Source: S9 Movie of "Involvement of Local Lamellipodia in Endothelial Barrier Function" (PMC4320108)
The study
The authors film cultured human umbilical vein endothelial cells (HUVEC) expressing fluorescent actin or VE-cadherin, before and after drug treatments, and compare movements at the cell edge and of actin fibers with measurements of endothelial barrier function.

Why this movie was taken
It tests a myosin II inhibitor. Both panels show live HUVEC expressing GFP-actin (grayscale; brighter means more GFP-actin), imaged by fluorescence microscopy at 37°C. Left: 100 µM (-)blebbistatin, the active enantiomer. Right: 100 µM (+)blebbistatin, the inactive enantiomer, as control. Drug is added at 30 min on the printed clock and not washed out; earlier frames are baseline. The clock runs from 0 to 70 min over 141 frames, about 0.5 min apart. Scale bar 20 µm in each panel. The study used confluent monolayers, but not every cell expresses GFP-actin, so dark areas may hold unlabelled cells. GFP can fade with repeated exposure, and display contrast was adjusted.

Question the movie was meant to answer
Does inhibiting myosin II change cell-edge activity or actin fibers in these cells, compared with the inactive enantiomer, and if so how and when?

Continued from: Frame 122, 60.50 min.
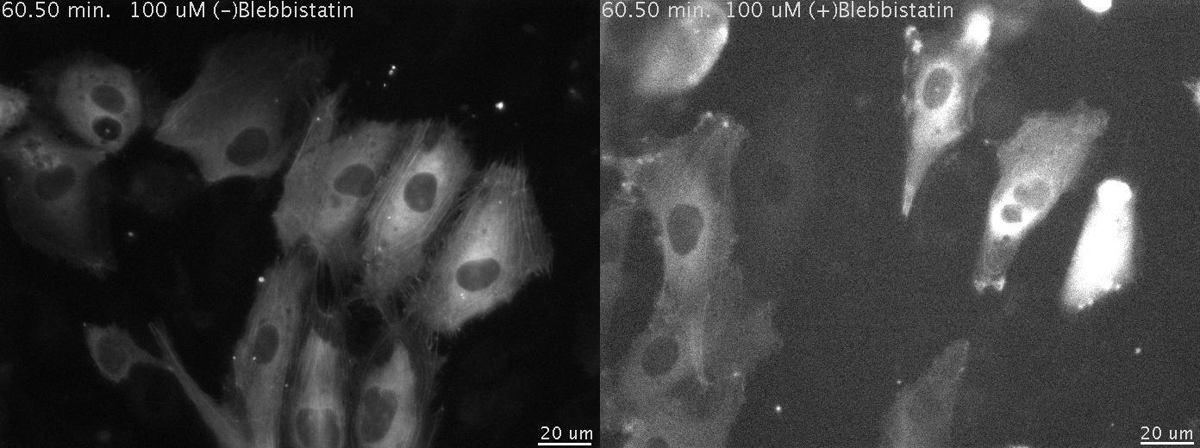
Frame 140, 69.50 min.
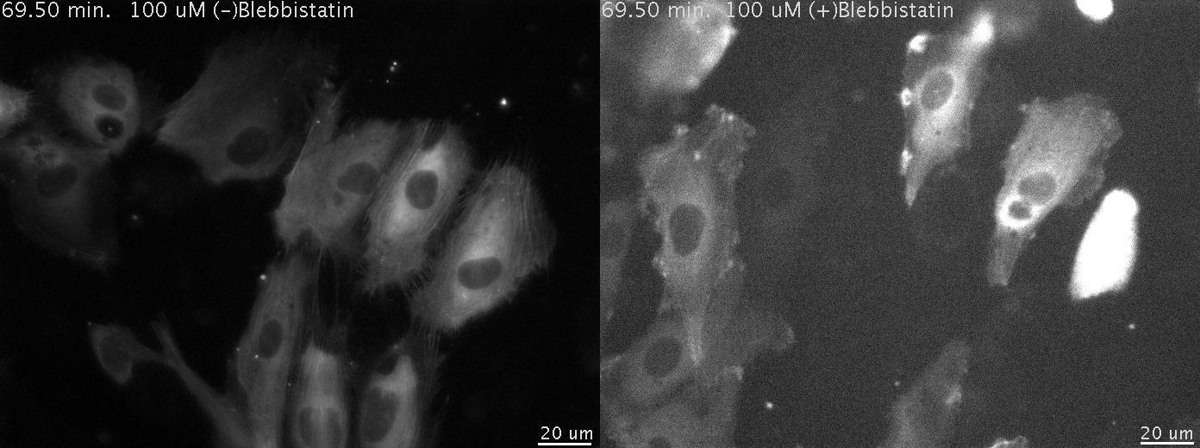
The actively treated junction gives way further while control cells keep cycling between protrusion and retraction almost forty minutes after addition. The narrow bridge that still tied an upper cell to the right-hand elongated cell parts between 67 and 67.5 min. The released strands retract, leaving a small actin-bright spot at the elongated cell's tip, and the main dark space merges with its neighbour, from about 160 µm² at 62 to 66 min to more than 500 µm². Such a snap shows that some tension, active or merely elastic, was still carried across the bridge. No large sheet forms to cover the space. Spikes and fibers persist in the upper cells, and threads still span the slit-like space alongside.

The control elongated cell pushes a thin, rimmed sheet toward its collapsed neighbour at 62 min, withdraws it by 63.5 min, and repeats this at 66.5 and 69.5 min, suggesting a flank primed for actin assembly, probably through local Rac and Arp2/3. Its actin-rich lower tip meanwhile narrows and dims. The slim cell gains bright knobs along one side by 68 min, and a cell in the left-hand cluster draws in a pointed sideways arm between 65 and 66.5 min. The collapsed cell becomes smoother without respreading. The contrast supports reduced edge activity under active drug, although the cells' different crowding limits it.

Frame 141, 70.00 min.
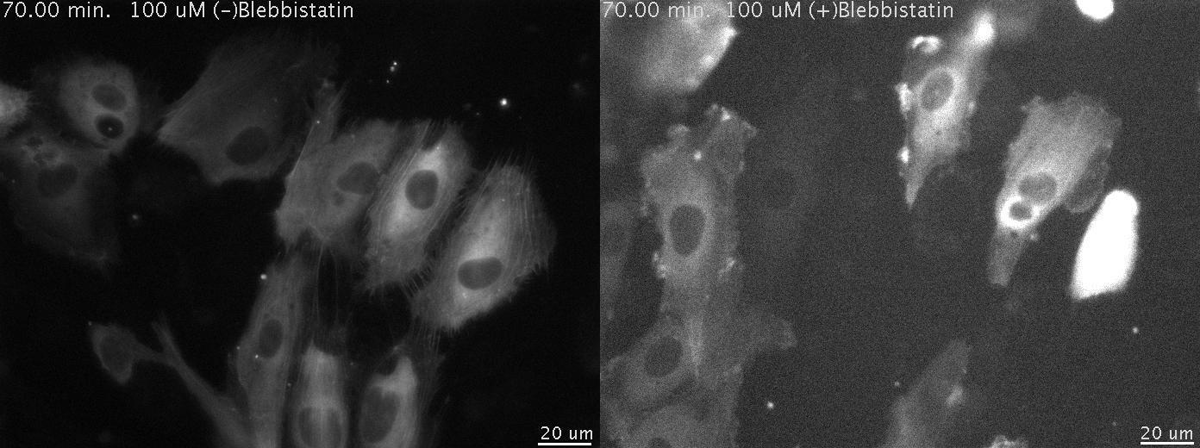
The control elongated cell is still spreading its flank sheet at the end of the recording. The patchy fold facing the collapsed cell becomes a more continuous thin lobe with a clearer rim, while the edge just above draws in slightly. This fits a lamellipodium or ruffle built by local actin polymerization beside a retracting stretch. The slim cell's side knobs also change shape, and one near its upper end opens into an arch, so these ruffles or blebs are still turning over.

The actively treated cells show no clear change: the enlarged dark space stays open, and edge spikes, remaining bundles and junctional threads stay in place.

Overall, this movie suggests that active blebbistatin quiets edge protrusion, beginning within about five minutes of addition and deepening until about 50 min, without abolishing fibers or collapsing cells, and that cell bodies nearly stop moving and a junction opens as the ruffles fade. Myosin II may help renew protrusion by strengthening adhesions, recycling actin or retracting old edges. The baseline held no comparable decline, but few cells and unequal crowding mean that edge tracking across more cells is needed.

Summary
Endothelial cell edges advance by actin polymerization and withdraw partly through myosin II contraction, while actin bundles link the cell body to adhesions and junctions. From 0 to 30 min, without drug, both groups ruffled, protruded and retracted over minutes, fibers persisted and most cell bodies crept a few µm. Edge activity in the active group did not decline over this period.

Neither group changed clearly in the first minute after addition, though a raised, lasting background suggests fluorescent drug reached the control cells by 30.5 min and the active group by 31 min. In active blebbistatin, edge remodelling fell to about two thirds of baseline by 32 to 40 min, half by 40 to 45 min and less than a third from about 50 min. The junctional ruffle opened into a sheet at 32.5 to 34 min, broke up by 37 to 40 min, flared at 40 to 42 min and then faded. Cell bodies nearly stopped by about 50 min. A dark space opened at the junction at about 46 min, grew, and enlarged abruptly when a bridge parted at 67 to 67.5 min. Fibers and edge spikes remained.

Control cells kept cycling: the elongated cell pushed out flank sheets at 58, 62, 66.5 and 69.5 to 70 min. One large control cell collapsed, mostly between 49 and 49.5 min.

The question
Yes for edge activity, within the limits of one field per drug. Active blebbistatin was followed by a decline in edge remodelling that began within about five minutes (30 versus 35 min), deepened to 50 min and lasted to 70 min, while controls dipped only briefly. Neither the 30 min baseline nor an untreated hour-long recording of similar cells shows such a sustained fall, so fading and spontaneous quieting are poor explanations. This suggests that myosin II activity helps sustain protrusion. The movie does not show whether protrusions became rarer, smaller or shorter-lived.

Fibers did not vanish. Many persisted at 47, 60 and 70 min; slight softening cannot be separated from focus and fading. In fibroblasts, 100 µM blebbistatin dissolved most stress fibers and turned lamellipodia into ruffles [PMC3396643], so these cells respond differently or inhibition here was partial. Blebbistatin precipitates above about 10 µM and is converted by light below 500 nm [PMC4886532], which could lower the effective dose during GFP imaging. Few cells, unequal crowding, and brightness and focus shifts limit the comparison.

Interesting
1. A dark space opened between upper and elongated cells under active drug: roughly 25 µm² at 46 min, 160 µm² at 62 min and more than 500 µm² by 68.5 to 70 min. Nuclei moved less than 2 µm from 50 to 70 min, so thin edges withdrew rather than whole cells separating. Intermittent junctional lamellipodia renew VE-cadherin contacts and monolayer integrity in other endothelial work [PMC5738342], so their loss could let a thinning contact fail. High confidence in the widening, moderate that it is a gap, low in the cause; the contact was already thinning before drug. Test with a membrane dye, VE-cadherin imaging and barrier measurements.

2. Vacuole-like compartments sit beside nuclei in both groups. The actin rim of one in the active group was bright at 0 min, weak at 7.5 min, bright again at about 22 to 25 min and faint by 62 min; the control's fills and reopens. They could be large macropinosomes that gain and lose actin coats. Moderate confidence that they are compartments, low on identity, since focus also shifts. Test with fluid-phase dextran, membrane markers and confocal stacks.

3. The large control cell's lower end recoiled about 23 µm within half a minute and the cell did not respread by 70 min. Adhesion failure under tension or phototoxic injury could explain it; the inactive enantiomer probably shares blebbistatin's phototoxicity. High confidence in the collapse, low in the cause. Test with adhesion and viability markers, traction microscopy and varied light dose.

